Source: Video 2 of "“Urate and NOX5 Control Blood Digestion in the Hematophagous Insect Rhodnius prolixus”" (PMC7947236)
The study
The authors inject double-stranded RNA into adult female kissing bugs to silence NOX5 (an enzyme that makes superoxide) or XDH (an enzyme that makes urate), feed them rabbit blood, and test what these enzymes do in digestion. Control insects receive dsMal, an unrelated bacterial sequence.

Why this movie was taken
It belongs to the recordings of gut movement. A live insect with wings and legs removed is seen from the dorsal side, with water on the abdominal cuticle so that internal organs show through. There is no fluorescent marker. In the authors' analysis, dark areas are anterior midgut and pale areas are ovary; their ratio in a chosen square was followed over time. One panel; head end at the bottom. Scale bar 2 mm. Recordings lasted 2 min; the frame interval is not given. No label states which dsRNA this insect received (control, dsXDH or dsNOX5) or the day after feeding.

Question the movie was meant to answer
Do the organs visible through the cuticle move, and if so where, how often and by how much?

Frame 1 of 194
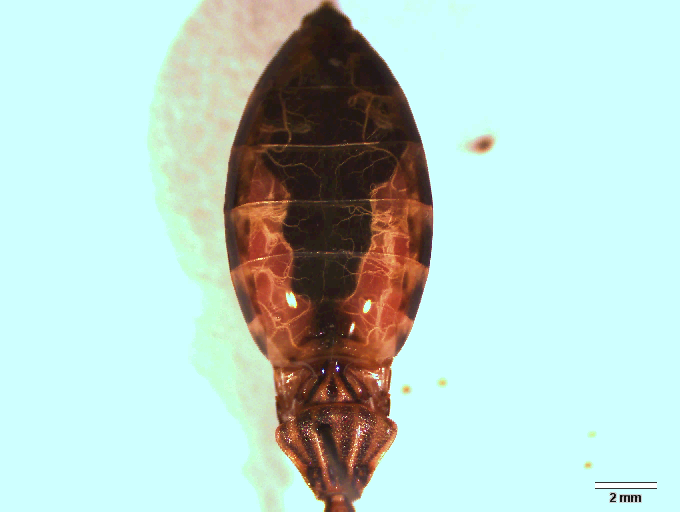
The anterior midgut of this female is a muscular sac that stores the blood meal. In *Rhodnius* it absorbs salt and water soon after feeding, then passes concentrated blood in portions to the posterior midgut, where most protein is digested. Its visceral muscle mixes and moves the contents, and earlier work links NOX5 to these contractions. The movie asks whether that motility can be seen and measured, though this insect's dsRNA treatment is unknown.

The gut is still well loaded: its dark, blood-filled mass occupies the midline and spreads across almost the whole width of the posterior abdomen. The ovaries lie on either side in the anterior half, their rounded reddish compartments probably growing oocytes, which in this species take up yolk and a heme-binding protein from the hemolymph. Tracheae branch over both organs, supplying oxygen and offering natural landmarks for tissue displacement.

Gut and ovary share one closed body cavity, so a contracting gut, or the ovary's own muscular sheath, could shift their border. The dorsal vessel and abdominal wall could also move tissue. The gut margins are smoothly indented beside the ovaries, but one frame cannot distinguish a contraction from simple packing, so motility is not yet established.

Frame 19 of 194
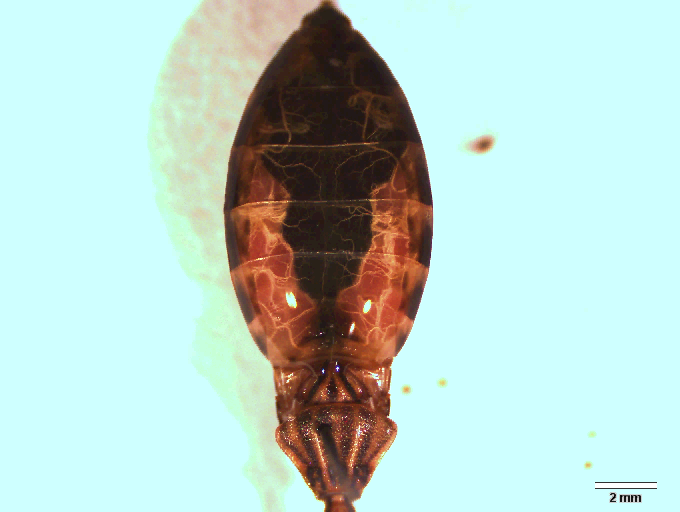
The anterior midgut has just begun its first visible contraction in this recording. For most of the interval the gut-ovary border stayed still. Then, within about a frame, the front end of the blood-filled sac, roughly 2.5 mm behind the thorax, drew in from both sides, somewhat more on one side. It narrowed from about 1.6 to 1.0 mm, a loss of roughly a third, and ovarian tissue filled the vacated space. The segment boundaries and body outline held their place, so abdominal wall movement is an unlikely cause.

The narrower neck that joins this sac to the thorax already had its present width when the recording started, so it is probably resting anatomy rather than part of the contraction. The two-sided narrowing probably reflects circular visceral muscle squeezing blood out of the sac's front end, with the ovaries shifting passively inward. Active pushing by both ovaries remains possible. Earlier observers of *Rhodnius* through the dorsal cuticle distinguished waves that run the length of the abdomen from local contractions near its front [PMC4405368]; one constriction cannot yet tell which this is.

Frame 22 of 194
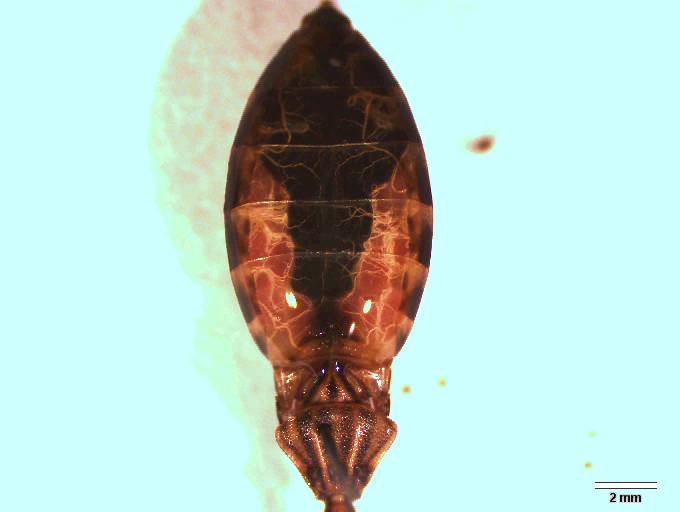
The constriction is now moving backward along the anterior midgut, which favours a travelling contraction over a squeeze fixed in one place. The front end of the sac has largely reopened, its dark contents pushing outward again on both sides, while the gut wall about 1.5 mm farther back is drawn inward by about 0.2 mm on each side and ovary fills the space. The side that moved more at the last note is slower to reopen, and the contraction on it trails the other side by about a frame, so the ring is probably slightly oblique. Nearby tracheae crowd toward the margin, so the gut wall itself is probably shortening there rather than merely being hidden by the ovary.

Circular muscle is probably relaxing in front while muscle behind it tightens, letting some blood slip forward into the region just released. The neck next to the thorax paled briefly around the start of the contraction and has almost recovered, so the activation probably spread a short way headward too. The broad posterior reservoir and segment boundaries hold still, keeping the movement local so far.

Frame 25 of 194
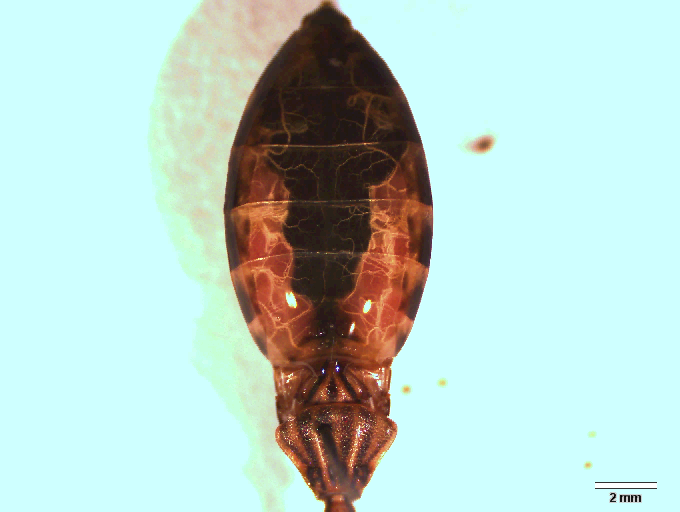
The contraction keeps travelling backward along the anterior midgut and now reaches the junction with the broad posterior reservoir, beside the rear ends of the ovaries. The gut wall that was drawn inward at the last note has returned almost to its resting outline, and the stretches between it and the junction have each narrowed and widened in turn. The junction itself is drawn in by about 0.2 mm on both sides. Tracheae over the front of the reservoir, nearly still earlier, now bend and shift with the wall beneath them, and the adjacent ovary edge is reshaped.

This sequence of tightening, release and tightening farther back is peristalsis: neighbouring circular muscle is probably activated in turn, with longitudinal fibres perhaps adding to the tracheal shifts. A shallow wave like this probably stirs the blood more than it propels it, and no emptying toward the posterior midgut is visible. In this species crop waves are also thought to drive hemolymph tailward outside the gut, complementing a heart that pumps it headward [PMC4405368], so the wave could serve circulation as well as digestion.

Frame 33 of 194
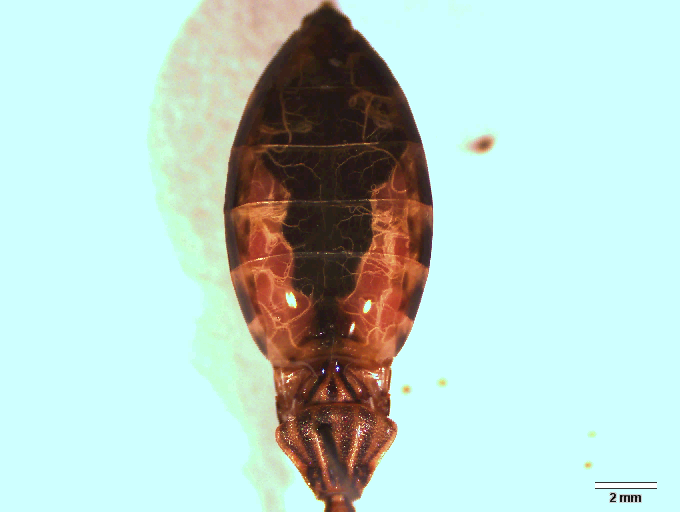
The contraction has crossed the junction and run a short way into the broad reservoir before fading, and the gut behind the ovaries is back at its resting width. In the first two or three frames, pale tissue and tracheae at the segment boundary over the front of the reservoir were pulled inward by about 0.15 mm, and tracheae on the gut wall behind that boundary shifted a frame or two later. The blood-filled shoulders beside the ovaries' rear ends meanwhile spread outward again. By about five frames into the interval the movement was over; little changes afterward.

Relaxing circular muscle and returning blood probably re-expand the junction together. The shift of the wall tracheae fades roughly 1.3 mm behind the segment boundary. The wave may end there, where a small shortening of a wide wall hardly deforms it, or continue unseen in the dark contents and on the ventral side. The whole gut outline has recovered, so net transport remains unproven, and no second wave has begun.

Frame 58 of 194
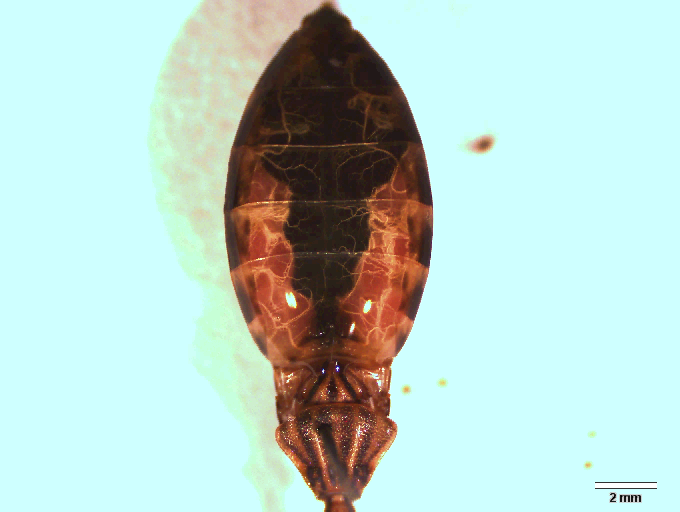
The anterior midgut is making a second backward-moving contraction, so the motility repeats in this insect. After the first wave, the gut-ovary border stayed almost still for about 20 frames. Then the neck just behind the thorax paled, and over the next three or four frames the change ran backward to the front end of the sac, which drew inward from both sides by about 0.55 mm in total before reopening. By the current frame the narrowed stretch lies between the ovaries, close to the junction, and tracheae bend and crowd along its wall.

The paling suggests that the blood-filled lumen under the neck briefly thinned, so this contraction probably started farther headward than the first, which appeared at the sac's front end. Circular muscle is again activated in sequence, then relaxes and rests. A pacemaker in the muscle, nervous input or stretch from the blood load could set this timing; the movie cannot separate them. Roughly 34 frames separate the two waves, but two events do not establish a regular rhythm. The gut recovers its outline behind the ring, so mixing remains better supported than emptying.

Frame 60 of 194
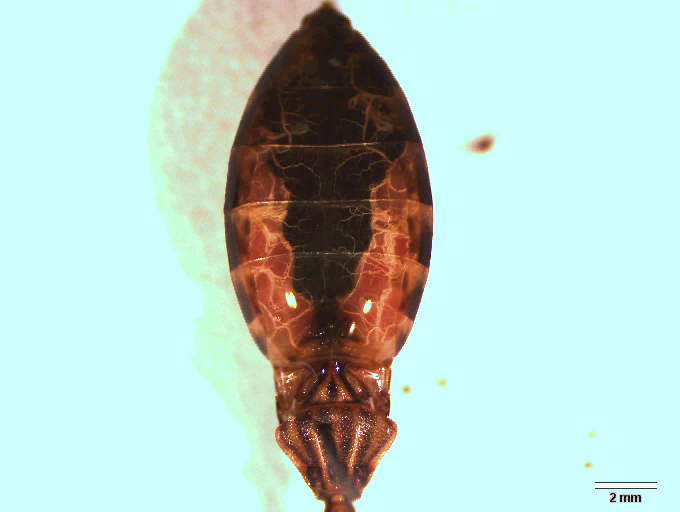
The second contraction has moved back to the junction between the narrow midgut and the broad reservoir, following the same path as the first. The stretch between the ovaries, drawn in at the last note, has widened again on both sides. Just behind it, the blood-filled shoulders at the ovaries' rear ends pull toward the midline on both sides. Ovarian tissue fills that space, and the large tracheae at the front of the reservoir swing inward with the wall.

Release in front and tightening behind within two frames fit circular muscle being activated in sequence. Blood squeezed from the junction probably helps refill the relaxing stretch, which would favour mixing. Tracheae behind the next segment boundary have hardly moved yet, so the wave has only just reached the reservoir. If the 194 frames cover the full 2 min, the waves are roughly 20 s apart, but that timing is a guess.

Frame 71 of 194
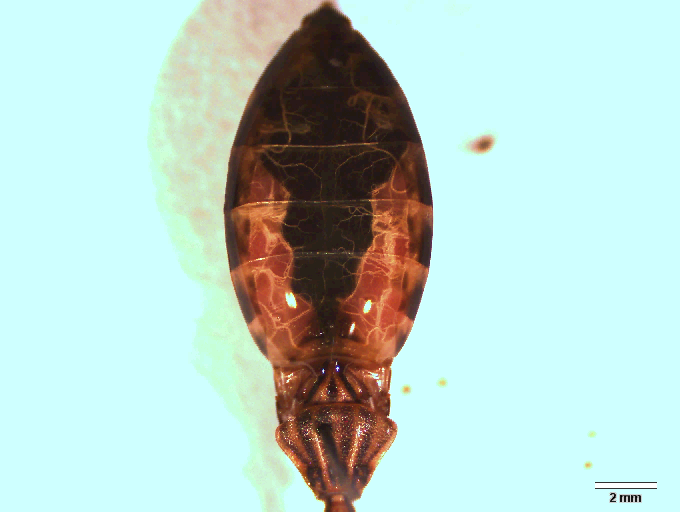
The second contraction ran past the junction into the front of the reservoir and died out there, and a third is now starting at the head end. Within the first two frames, tissue and large tracheae at the segment boundary over the front of the reservoir swung inward by up to about 0.2 mm, and wall tracheae just behind it shifted a frame later. As that happened, the blood-filled shoulders beside the ovaries' rear ends spread outward and the tracheae over them settled back into broad curves. Relaxing circular muscle and returning blood probably widen the junction together, as after the first wave.

The movement again fades about 1.3 mm behind the segment boundary, so both waves have travelled the same length of gut. The gut-ovary border then rests for several frames at its earlier width. In the last frame or two the neck behind the thorax pales as it did before the second wave, although the sac has not yet narrowed. That comes only about 20 frames after the previous start, so the pauses between waves are uneven. Net emptying remains unseen.

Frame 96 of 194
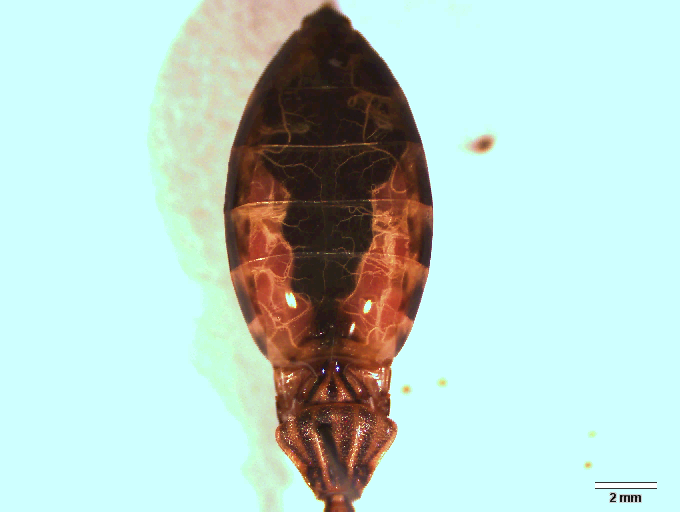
The anterior midgut has completed a third contraction, as strong as the first two, and returned to rest. The sac's front end drew in from both sides by about 0.5 mm early in the interval. The narrowing then ran backward between the ovaries, reached the junction about six frames later and pulled on the front of the reservoir about two frames after that. Tracheae crowded toward the margin at each level in turn and then spread out. The ring covered the visible gut at roughly 0.6 mm per frame, close to the earlier waves.

This contraction reached the sac about 21 frames after the second, against 34 between the first two, so timing varies while depth, path and speed hardly do. That pattern fits a conducting muscle layer that responds fully each time it is triggered, with the variability lying in the trigger. For the last ten frames or so the gut-ovary border has been nearly motionless, and its width matches that before the wave. The wall has moved without visible lasting loss of volume, which again favours stirring over emptying.

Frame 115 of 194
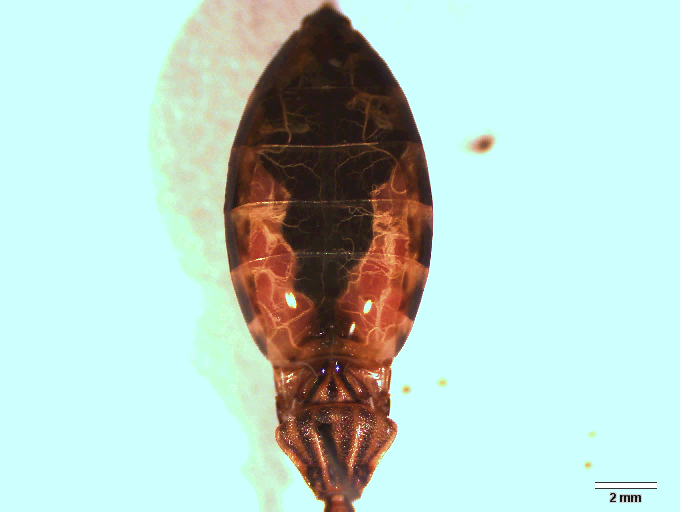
The anterior midgut is beginning its fourth contraction after the longest rest so far. For most of the interval the gut-ovary border and the tracheae over it stayed almost still. Then, a frame or two before the current one, the front end of the sac drew in from both sides by about 0.55 mm in total, and by now the narrowing is moving back, more visibly on one side. Ovarian tissue bulges into that space, and fine tracheae there bunch and curl along the margin, as expected if the gut wall beneath them is shortening.

The neck pales together with the sac's front end this time, or slightly after it, instead of several frames before as in the second and third waves. The first wave did the same. The trigger site is therefore not fixed: it probably lies sometimes in the neck and sometimes at its entry into the sac. This onset comes about 40 frames after the third, so the pauses now range from about 21 to 40 frames. The shoulders and reservoir have not yet responded, so backward travel to the junction is not shown for this contraction.

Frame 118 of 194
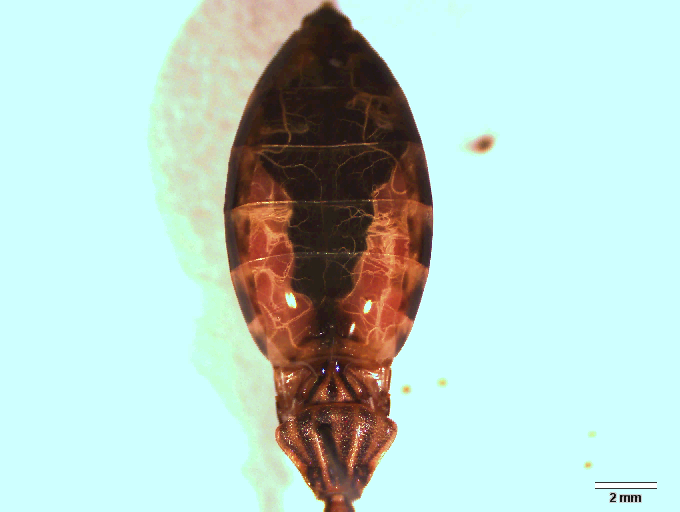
The latest contraction is now travelling backward along the anterior midgut, supplying the evidence missing at the last note. The front end of the sac has reopened, its ovary bulge flattening into a smoother border, and the neck has regained its resting darkness. Over the same three frames the stretch between the ovaries draws inward by about 0.2 mm on each side, and on the more mobile side its tracheae bunch into tight folds at the gut margin. A curled trachea farther forward opens out as the wall beneath it relaxes.

Release in front with tightening behind again fits circular muscle activated in sequence. The nearly equal narrowing on the two sides supports a contracting ring. One margin trails the other by about a frame, so the ring is probably slightly tilted rather than one-sided. Blood squeezed from it probably helps refill the stretch in front. The rear shoulders and reservoir tracheae hardly move, so the wave has not visibly reached the junction.

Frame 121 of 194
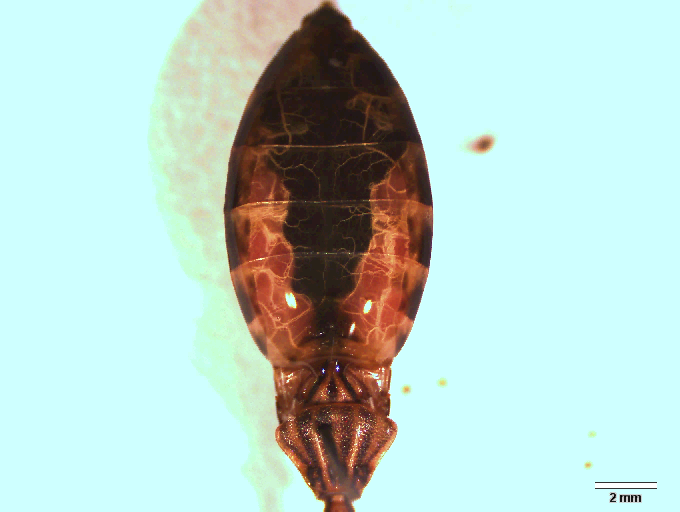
The latest contraction has moved back to the junction with the broad reservoir, so it repeats the path of the earlier waves. The stretch between the ovaries, drawn in at the last note, widens on both sides, and the tracheae bunched at its margin on the more mobile side loosen and spread out. Meanwhile the blood-filled shoulders at the ovaries' rear ends draw inward: the ovary on the more mobile side now juts toward the midline as a blunt corner, and the opposite ovary bulges slightly less. Tracheae at the front of the reservoir bend as the wall beneath them shortens.

The ring has advanced just under 1.5 mm in three frames, or a little under 1 mm/s if the 194 frames span 2 min. A repeated route and speed suggest orderly spread of activation through circular muscle. Blood probably slips forward into the relaxing stretch, again favouring mixing. The rear reservoir barely moves, and the gut in front of the ring is back at its resting width.

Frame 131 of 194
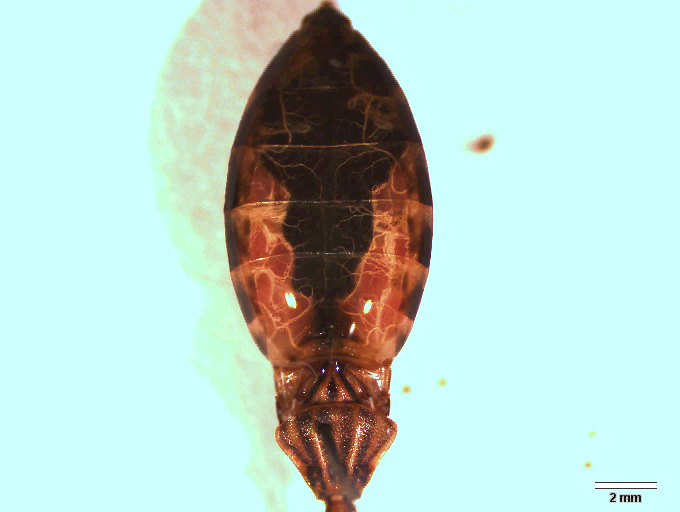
The latest contraction has passed through the front of the reservoir and ended, and the anterior midgut is resting again. In the first one or two frames, tissue and tracheae at the segment boundary over the front of the reservoir were drawn inward by nearly 0.2 mm, and wall tracheae behind it moved a frame later, so the wave did run into the reservoir before fading, as the earlier ones did. Within about three frames the blood-filled shoulders spread outward on both sides and the rear ends of the ovaries were pushed back toward the flanks. Relaxing circular muscle probably lets blood refill this stretch.

The wall also moves lengthwise: tracheae near the boundary are drawn slightly headward as the ring arrives, then slip tailward past their resting place once it has gone by, as expected if a short contracting zone tugs on the wall from both sides while it travels. The gut-ovary border then barely moves. Fine tracheae over the narrow midgut settle into new curls without any matching narrowing of the gut, so they do not signal a new contraction. The near-complete return to the resting outline again suggests mixing.

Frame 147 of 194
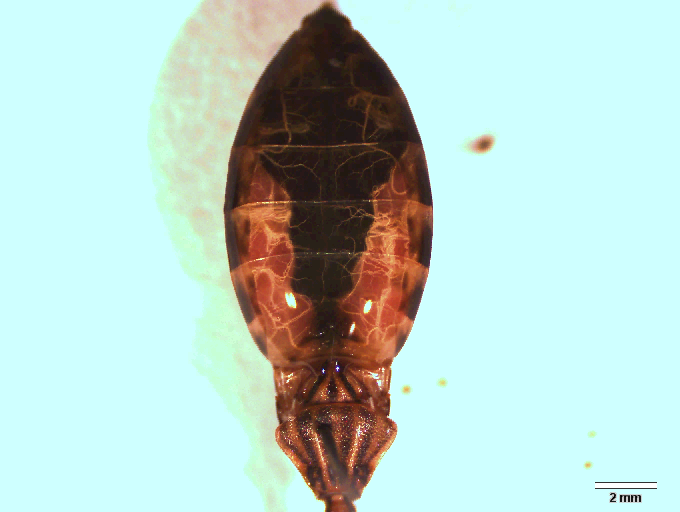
The anterior midgut is in its fifth contraction after a rest, and the ring is already well back. The gut-ovary border barely shifts for about the first half of the interval. Then the neck behind the thorax pales, and about four frames later the sac's front end draws inward from both sides by about 0.6 mm in total, with ovary bulging into the space. By the current frame that border has smoothed outward, while the gut between the ovaries is drawn in by about 0.2 mm on each side. Its tracheae crowd into folds, most obviously on the more mobile side.

The order from neck to sac to mid-gut matches the second and third waves and again fits circular muscle activated in sequence. The similar narrowing of the two margins fits a ring, even though folding of tracheae makes one side look busier. This wave reaches the sac roughly 30 frames after the previous one, so the intervals, about 21 to 40 frames, suggest a loose rhythm rather than a strict clock. The junction and reservoir have not clearly responded.

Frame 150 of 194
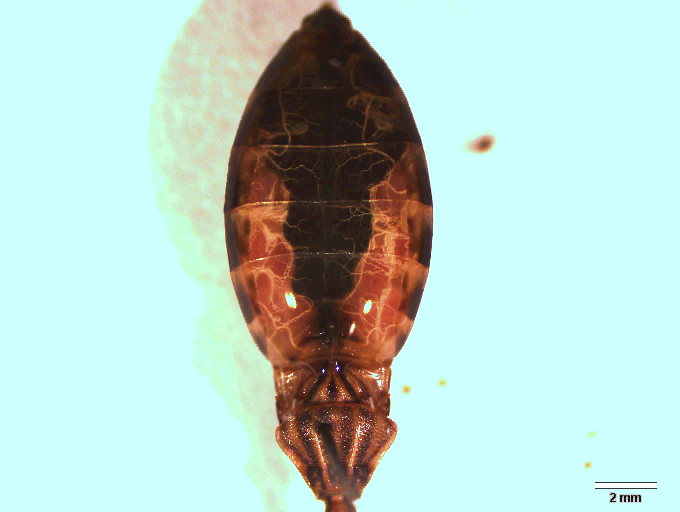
The contraction that began before the last note has now moved back to the junction with the reservoir, so this wave too follows the established route. The gut between the ovaries widens again on both sides, its margin straightening as the folded tracheae there spread apart. Just behind, the blood-filled shoulders draw inward by about 0.2 mm on each side, and on the more mobile side the rear end of the ovary forms a blunt corner toward the midline.

Over the front of the reservoir, the large lateral tracheae pull inward and headward and their branches turn wavier, as if the wall beneath them were shortening, perhaps with longitudinal muscle adding to the circular squeeze. Tracheae farther back barely move. The advance again takes about three frames, so conduction looks far more reproducible than the pauses between waves. Blood probably slips forward into the relaxing stretch, which is already back at its resting width.

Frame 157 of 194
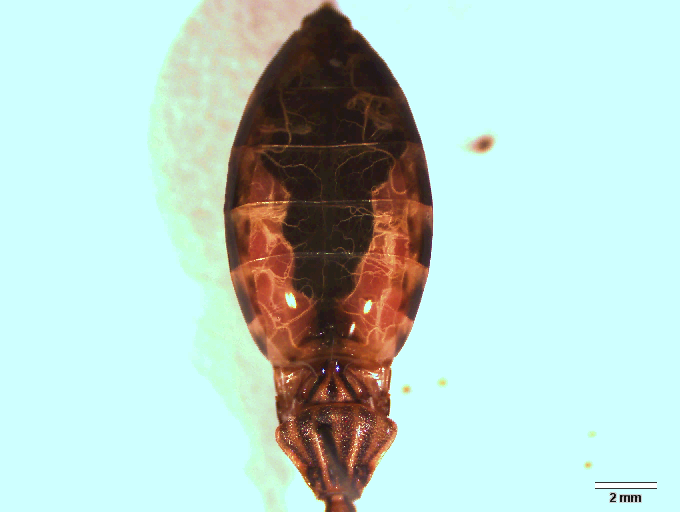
The latest contraction has released the junction, run into the front of the reservoir and faded, and the anterior midgut is returning to rest. Within about three frames the blood-filled shoulders spread outward on both sides, pushing the rear ends of the ovaries back toward the flanks and flattening the blunt corner. In the same frames tissue and tracheae at the segment boundary behind them are drawn inward by nearly 0.2 mm, then swing out into broad curves. Relaxing circular muscle and returning blood probably reopen the junction, as after earlier waves.

At that boundary, a tracheal loop that had been drawn headward slides back tailward, slightly beyond its resting place, while the boundary itself stays still. The gut wall has therefore moved lengthwise as well as sideways. The order, headward as the ring approaches and tailward once it has passed, fits a short stretch of wall that contracts lengthwise as it travels, probably with longitudinal muscle involved. From then on, the gut-ovary border barely moves, and the recovered outline again gives no sign of net emptying.

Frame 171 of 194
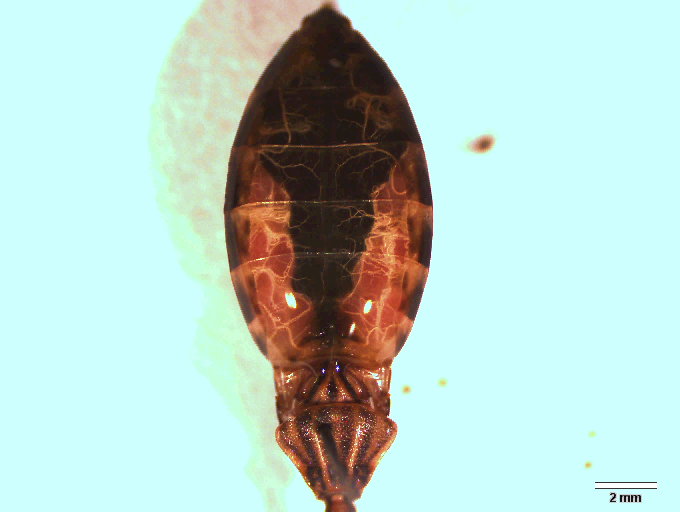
The anterior midgut is in its sixth contraction after a short rest, and the ring has already moved back between the ovaries. The gut-ovary border stays nearly still for the first half of the interval. Then the neck pales, and about four frames before the current one the sac's front end draws inward on both sides, with fine tracheae bunching on the more mobile side a frame later. By the current frame that margin has eased outward again, while the stretch between the ovaries narrows on both sides and its tracheae crowd into folds.

The two-sided narrowing again supports a contracting ring of circular muscle, as in the previous wave, and the start in the neck is the fourth of this kind in six waves. This wave reaches the sac roughly 24 frames after the last, within the 21 to 40 seen so far, so activation recurs loosely rather than with a fixed period. Neither the shoulders nor the reservoir has clearly responded, so arrival at the junction is not yet shown.

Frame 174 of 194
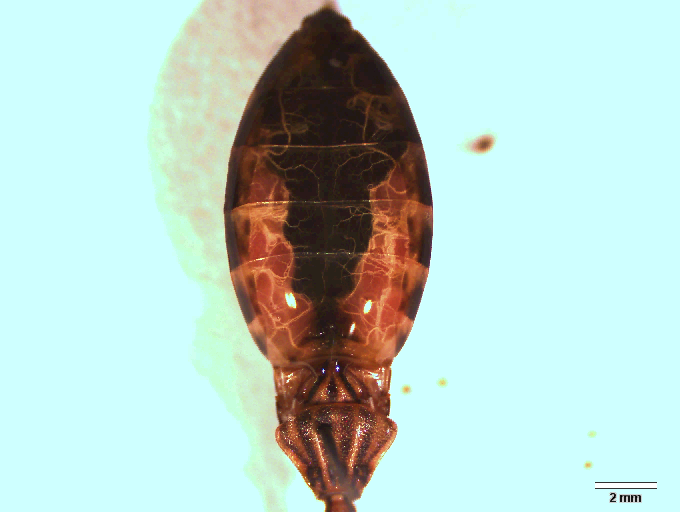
The latest contraction has moved back to the junction with the broad reservoir, completing the route taken by the earlier waves. The anterior midgut between the ovaries widens on both sides, and the tracheae folded at its margin spread apart. Just behind, the blood-filled shoulders draw in on both sides: the ovary on the more mobile side again forms a blunt corner, and the opposite ovary fills out toward the midline.

At the front of the reservoir, the lateral tracheae pull inward, and a loop near the segment boundary slides about 0.05 mm toward the head past that boundary, which stays still. The loop slid headward at the same phase of the previous wave, so the lengthwise movement belongs to the contraction cycle. Longitudinal muscle probably shortens there along with the circular ring, though traction from the narrowing junction could look similar. Tracheae farther back barely move, and the gut in front of the ring has regained its resting width, again favouring local mixing over emptying.

